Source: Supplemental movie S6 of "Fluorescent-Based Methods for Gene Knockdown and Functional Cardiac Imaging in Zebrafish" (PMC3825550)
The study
The authors inject zebrafish eggs with a morpholino (MO) against cardiac troponin T (tnnt2a), mixed with a lissamine-labelled control MO (Lis-MO) that has no target. The lissamine fluorescence intensity (FI) of each living embryo is used to estimate how much MO it received. They also develop imaging methods to measure heart function.

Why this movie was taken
It is one of a set showing hearts of embryos with low, intermediate or high FI, injected with control MO or tnnt2a MO. This embryo (poorly pigmented nacre line, 60 h post-fertilization) received 20 µM tnnt2a-MO1, a splice-blocking MO designed to skip exon 3, with 50 µM Lis-MO, and had high FI. Single bright-field view of the pericardial area on an inverted microscope; grey levels are transmitted light and no fluorescent marker is shown. 117 frames, 692 by 516 pixels. No clock or scale bar is visible in the first and last frames; the frame interval for this movie is not stated.

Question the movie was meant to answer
What do the form and movement of the heart look like in an embryo estimated to have received a large amount of tnnt2a-MO1?

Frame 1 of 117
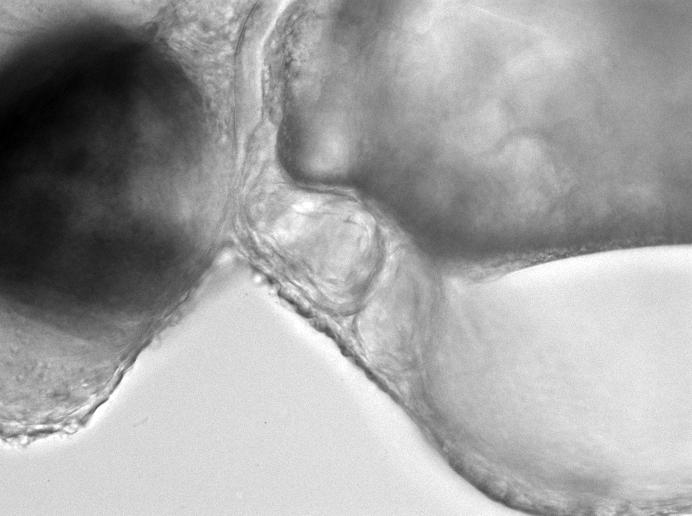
The zebrafish heart at 60 h is a looped two-chambered pump: blood enters the atrium, crosses the atrioventricular canal into the ventricle and leaves through the outflow tract. Each beat begins with an electrical wave that raises calcium in the cardiomyocytes. Calcium acts on the troponin complex, which troponin T anchors to tropomyosin on the thin filament, allowing myosin to pull on actin. In other work, losing tnnt2a disrupts sarcomere assembly and gives a silent heart, while embryos survive for days on diffused oxygen. Here the splice-blocking MO should reduce normal tnnt2a transcript, and high lissamine FI suggests a large dose, so the test is whether the walls can still contract.

The heart lies between the head, with its pigmented eye (nacre spares the retinal pigment epithelium), and the opaque yolk. A rounded chamber, probably the ventricle, abuts a paler chamber behind it, probably the atrium. The heart has therefore formed its chambers, but no dense pool of blood cells is evident in them. The two chambers nearly fill the space around the heart. The large clear compartment lies behind the atrium and beneath the yolk, closed off by a thin partition that is probably the rear wall of the pericardium. It is probably fluid under the yolk-sac skin: in two of this study's 20 µM control embryos the yolk lies almost against the skin. Such oedema is expected when circulation fails, though it is not specific to it. One frame cannot show whether the heart beats.

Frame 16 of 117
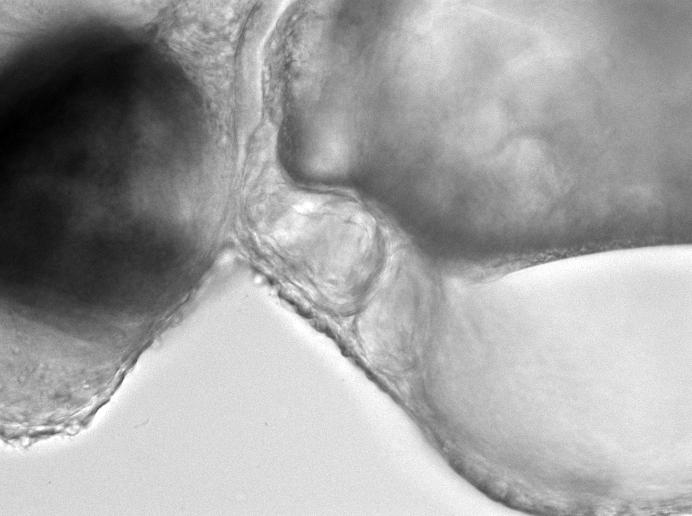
The ventricle does not contract over this interval. The rounded chamber keeps the same outline and lumen width, with no inward thickening of its wall and no reciprocal filling and emptying with its neighbour. The presumed atrium is just as still. The head slides slowly and steadily toward the ventral side and carries the heart a little with it, a one-way drift with no rhythm, so it is settling of the embryo rather than cardiac work.

This fits walls that cannot turn excitation into force. In other work, silent heart morphants lacking tnnt2a still fire cardiac calcium transients, though more slowly than normal (PMC11118826), so the pacemaker may be active here too, but bright field cannot show that. No blood cells are seen being pushed through the chambers, and the clear compartment beneath the yolk holds its shape.

In a control embryo from the same study the heart beats about once every 12 frames. If this movie was taken at a similar rate, these 16 frames already span more than one normal beat, but a slower or infrequent rhythm remains possible.

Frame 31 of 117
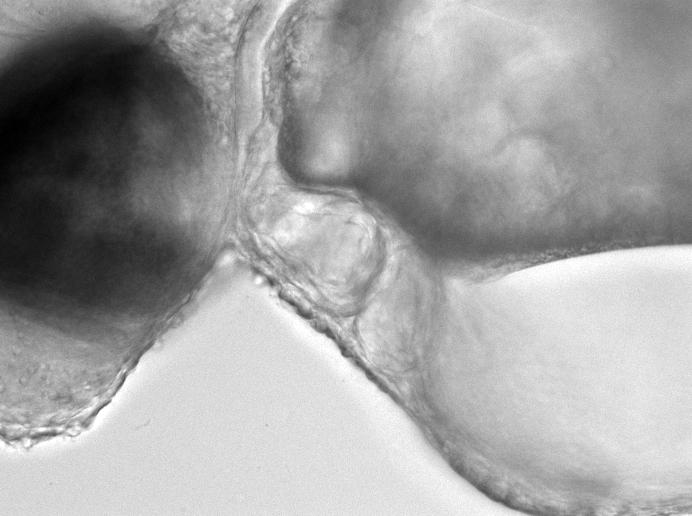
The heart stays still through this second interval: the ventricle keeps its rounded outline and lumen, and the presumed atrium beside it neither shortens nor fills. Every frame shows the same shape, so this is not a chance sampling of one phase of the beat. The only change is the continuing slow slide of the head toward the ventral side, which never reverses as a beat would.

Stillness in both chambers, if the paler region is indeed the atrium, fits loss of tnnt2a, which is known to be needed in atrial and ventricular myocardium alike. It argues against a block confined to the ventricle, where the atrium would keep beating. A failed pacemaker would also leave both chambers still, and bright field cannot separate the two. No moving blood cells are evident, and the fluid compartment beneath the yolk is unchanged.

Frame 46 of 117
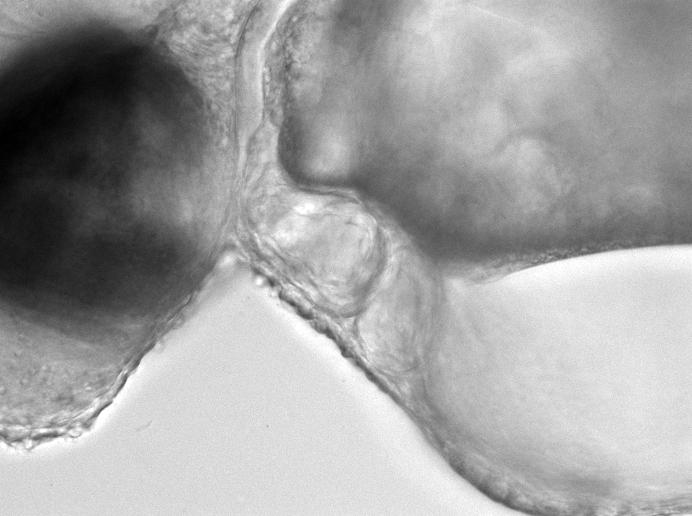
The heart still produces no visible beat. The ventricle holds the same outline and open lumen throughout, and the junction with the presumed atrium is not tugged either way. The atrium's inner contours keep their form, without the shortening and refilling of a pumping cycle. The eye and head margin go on sliding slowly in one direction, farther than the heart does, which is settling and not cardiac work.

The lack of pulling at the junction is informative, because even a weak contraction in one chamber should displace the thin wall it shares with its neighbour. A splice-blocking MO can leave some normally spliced transcript, and partial tnnt2a loss might be expected to leave a beat; the embryo given the same MO but with intermediate FI does keep one, moving both chambers about once every 20 frames. The stillness here therefore suggests that too little functional troponin T remains for useful force, although bright field measures neither transcript nor protein. At a similar frame rate, even a rhythm as slow as that one would have shown itself by now; a slower one remains possible.

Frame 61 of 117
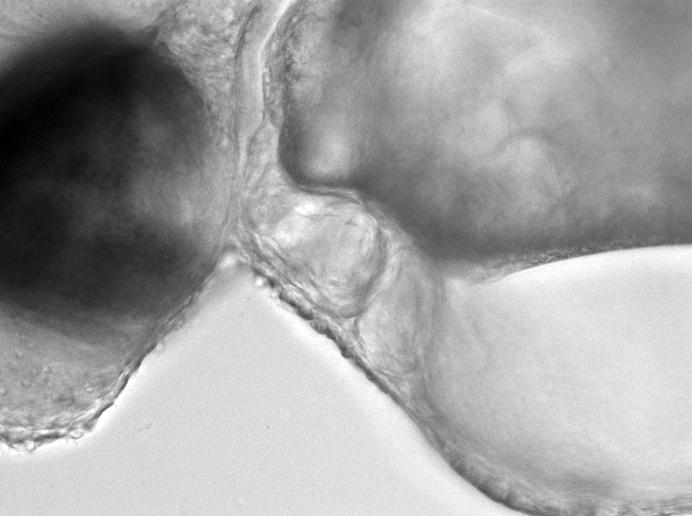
The heart remains silent, now just past the midpoint of the movie. The ventricle keeps its outline and open lumen in every frame, and its junction with the presumed atrium is not pulled. The atrium's inner folds keep their pattern, and the head margin continues its slow one-way slide, so neither counts as a beat.

The state in which the ventricle has stopped is informative. Its lumen stays open rather than squeezed shut, which argues against sustained contracture and fits walls that generate little or no force, as expected if thin filaments and sarcomeres fail to assemble without troponin T. Bright field does not resolve sarcomeres here, so that cause is inferred. General death of the embryo also seems less likely, because the tissue beside the eye is still translucent, without the clouding typical of necrosis, though this alone does not prove viability.

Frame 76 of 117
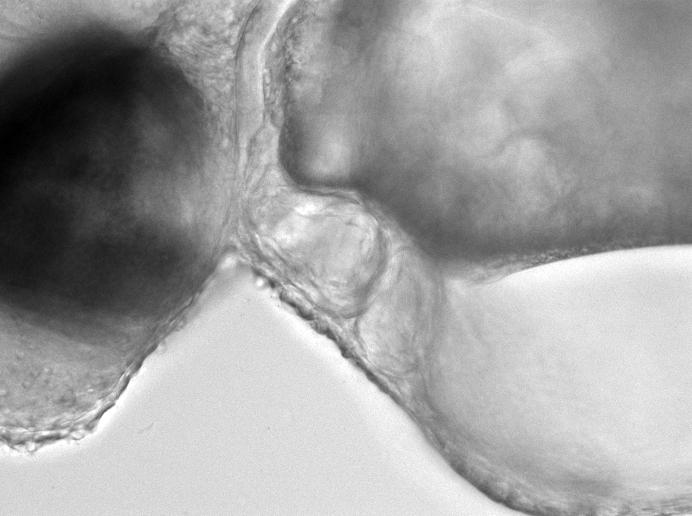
The heart remains silent, and neither chamber goes through any part of a beat. The ventricle keeps its open lumen and its junction with the presumed atrium stays in place. The head below the eye keeps sliding steadily toward the ventral side, without the back-and-forth that cardiac work would give.

The fluid-filled compartment beneath the yolk also holds its shape, as expected of an oedema that probably built up over hours. A kidney without blood pressure cannot filter out the water that enters from the dilute medium, which probably contributes, although kidney function is not visible. The pericardium around the heart is much less swollen, since the chambers nearly fill it, and a similar compartment lies beneath the yolk of the intermediate-FI embryo, whose heart still beats. The oedema therefore fits earlier, prolonged circulatory weakness but cannot by itself tell a silent heart from a feeble one; here it is the stillness of the walls that does.

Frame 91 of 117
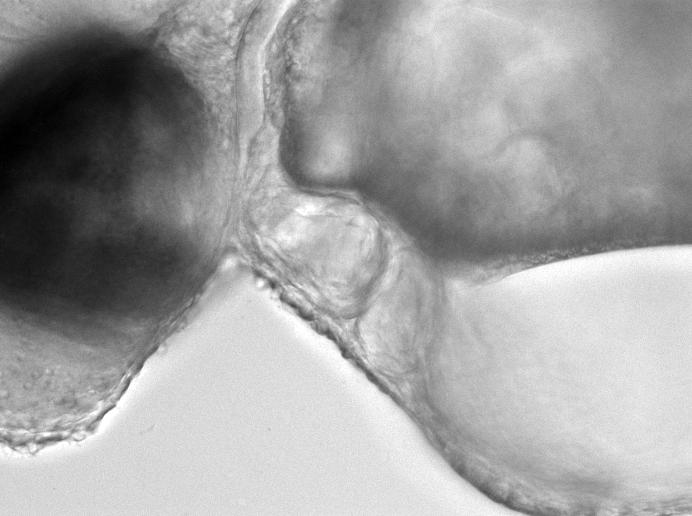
The heart is still silent. The ventricle keeps its rounded outline and open lumen, and the presumed atrium neither shortens nor refills. The head goes on sliding slowly below the eye, without a matching change in chamber size, so it does not indicate a beat.

The form of the heart may itself record the long absence of pumping. In this view the ventricle and the presumed atrium lie one behind the other with broad faces pressed together, rather than overlapping side by side as expected after looping at this age. The chambers are not drawn into a thin string: the ventricle is nearly as wide as long, unlike the narrow heart of the intermediate-FI embryo, which hangs free in a swollen pericardium. In other work, heart tubes explanted at 26 h still loop in culture (PMC8354640), so looping is largely built into the tissue, whereas silent heart mutants fail to form the endocardial cushions that precede the valves (PMC406396). The in-line arrangement could come from missing mechanical load, crowding between yolk and fluid compartment, or the angle of view. The valve cannot be identified here, so whether it formed remains open.

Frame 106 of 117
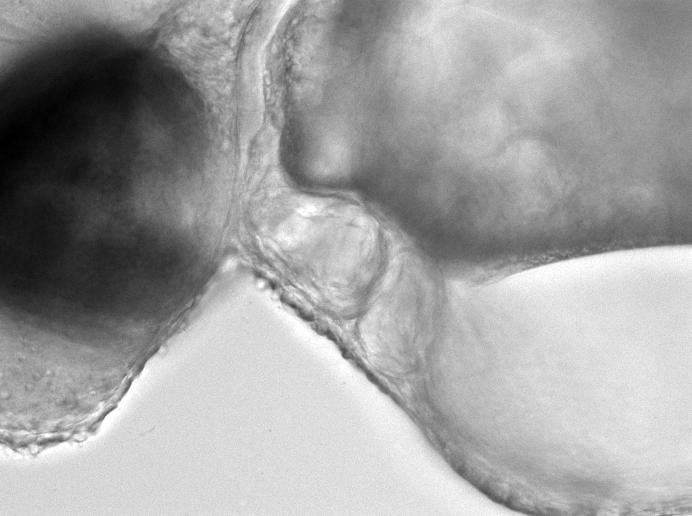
Both chambers are still silent. The ventricle's outline and open lumen match those at the previous note. The presumed atrium also keeps its shape: the curve of its inner contour beside the junction is unchanged once the slow drift of the embryo is allowed for, and no blood is seen crossing into the ventricle. A twitch would shorten the atrial wall and then release it within a few frames, and no such excursion occurs.

The atrium's silence matters because it is the chamber where the impulse arrives first from the pacemaker, and its thin wall would yield to even a little force. If some normally spliced transcript escaped the MO, too little troponin T was apparently made from it to move either chamber visibly. In other work, a tnnt2a morpholino completely abolished ventricular contraction at 3 days while calcium transients went on, with some impulses blocked between atrium and ventricle (PMC11118826). Excitation may therefore continue here unseen.

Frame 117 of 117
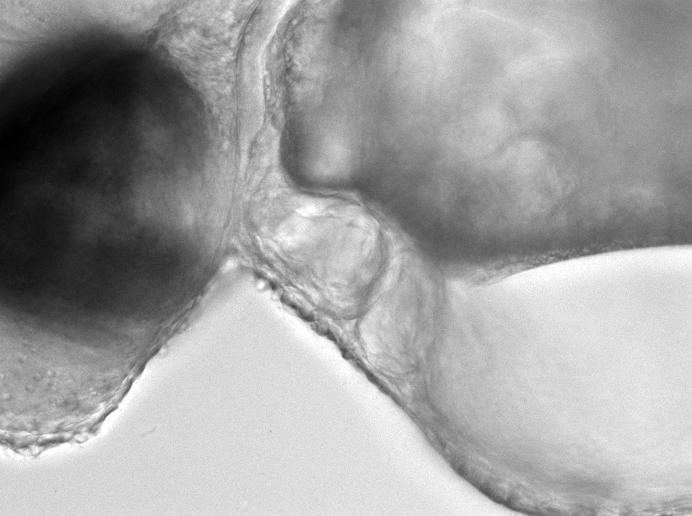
The heart ends the movie without a single beat. The ventricle keeps its open lumen and junction, and the presumed atrium shows no shortening, refilling or passage of blood. After slow drift is removed, the area of each chamber never varies by as much as 0.2% in the whole movie, whereas in the intermediate-FI embryo the same measure swings by several percent with every beat. Controls of this study beat about once every 12 frames, so at a similar frame rate about ten normal beats are missing here.

Taken together, this embryo has a heart that formed its chambers but does not pump, with the chambers lying in line and a large fluid compartment beneath the yolk. That matches the known silent heart phenotype and is what a large effective dose of tnnt2a-MO1 should produce. The beating heart of the intermediate-FI embryo, given the same MO, fits a graded effect of dose, though one embryo per level proves little. The link remains indirect, because lissamine reports the co-injected control MO rather than exon 3 skipping or troponin T loss, and nonspecific toxicity can also cause oedema; control embryos with similarly high FI are the needed comparison.

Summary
The 60 h zebrafish heart normally pumps when calcium acts on troponin, which troponin T anchors to the thin filament, letting myosin pull on actin. This embryo's heart formed a rounded chamber, probably the ventricle, pressed against a paler one, probably the atrium. Through all 117 frames neither chamber beat: the area of each varied by less than 0.2% around a slow drift, against several percent per beat in the intermediate-FI embryo of the same series. The junction was not pulled, and no blood was seen moving. The head slid slowly and steadily relative to the yolk, which is settling and not beating. A large clear compartment, probably oedema fluid beneath the yolk, kept its shape, while the pericardium around the heart was nearly filled by the chambers. Stillness fits walls without enough troponin T to make force, although excitation was not recorded. Times can be given only as frames because the interval is unknown.

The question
The movie answers this well for form and movement in one embryo. The heart has two in-line chambers with an open ventricle, and it does not beat in any frame. A control heart of the same study beats about ten times in as many frames, and the intermediate-FI tnnt2a-MO1 heart six times, so if the frame rates are similar this heart is silent rather than merely slow. A rhythm slower than the whole movie, or movement below what the image resolves, cannot be excluded. This matches the known silent heart phenotype expected from a high tnnt2a-MO1 dose; in other work a tnnt2a morpholino also abolished contraction completely (PMC11118826). The movie does not show that troponin T loss is the cause. That needs high-FI control embryos, RT-PCR for exon 3 skipping and rescue with MO-resistant tnnt2a mRNA.

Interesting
First, the fluid lies mainly beneath the yolk, behind a thin partition at the rear of the atrium, and not around the heart. The intermediate-FI embryo has the same compartment plus a wide pericardium, although its heart still beats, so the amount and place of oedema do not simply follow the loss of beating. The position is fairly clear, but the identity of the partition as the rear pericardial wall is a guess. A pericardial or endothelial reporter would settle it.

Second, the chambers lie one behind the other without being stretched thin. In other work heart tubes loop in culture outside the embryo (PMC8354640), and abnormal atrial and canal shape in a third of tnnt2a morphants was put down to oedema (PMC11118826), so lack of beating need not be the direct cause. Confidence in incomplete looping is low from a single view. Imaging a myocardial reporter in three dimensions from 30 h, before and after oedema develops, would separate these.

Third, the ventricle stays open, without sign of contracture, and no dense blood pool is evident in it. Blood cells may be held elsewhere in the vessels, or be too pale or out of focus to see; confidence is moderate for the open lumen and low for absent blood. A gata1 reporter would locate the cells, and cardiac calcium imaging would show whether excitation persists. The small bumps on the skin over the heart are probably ordinary surface cells seen edge-on, because a control embryo shows them even more strongly.

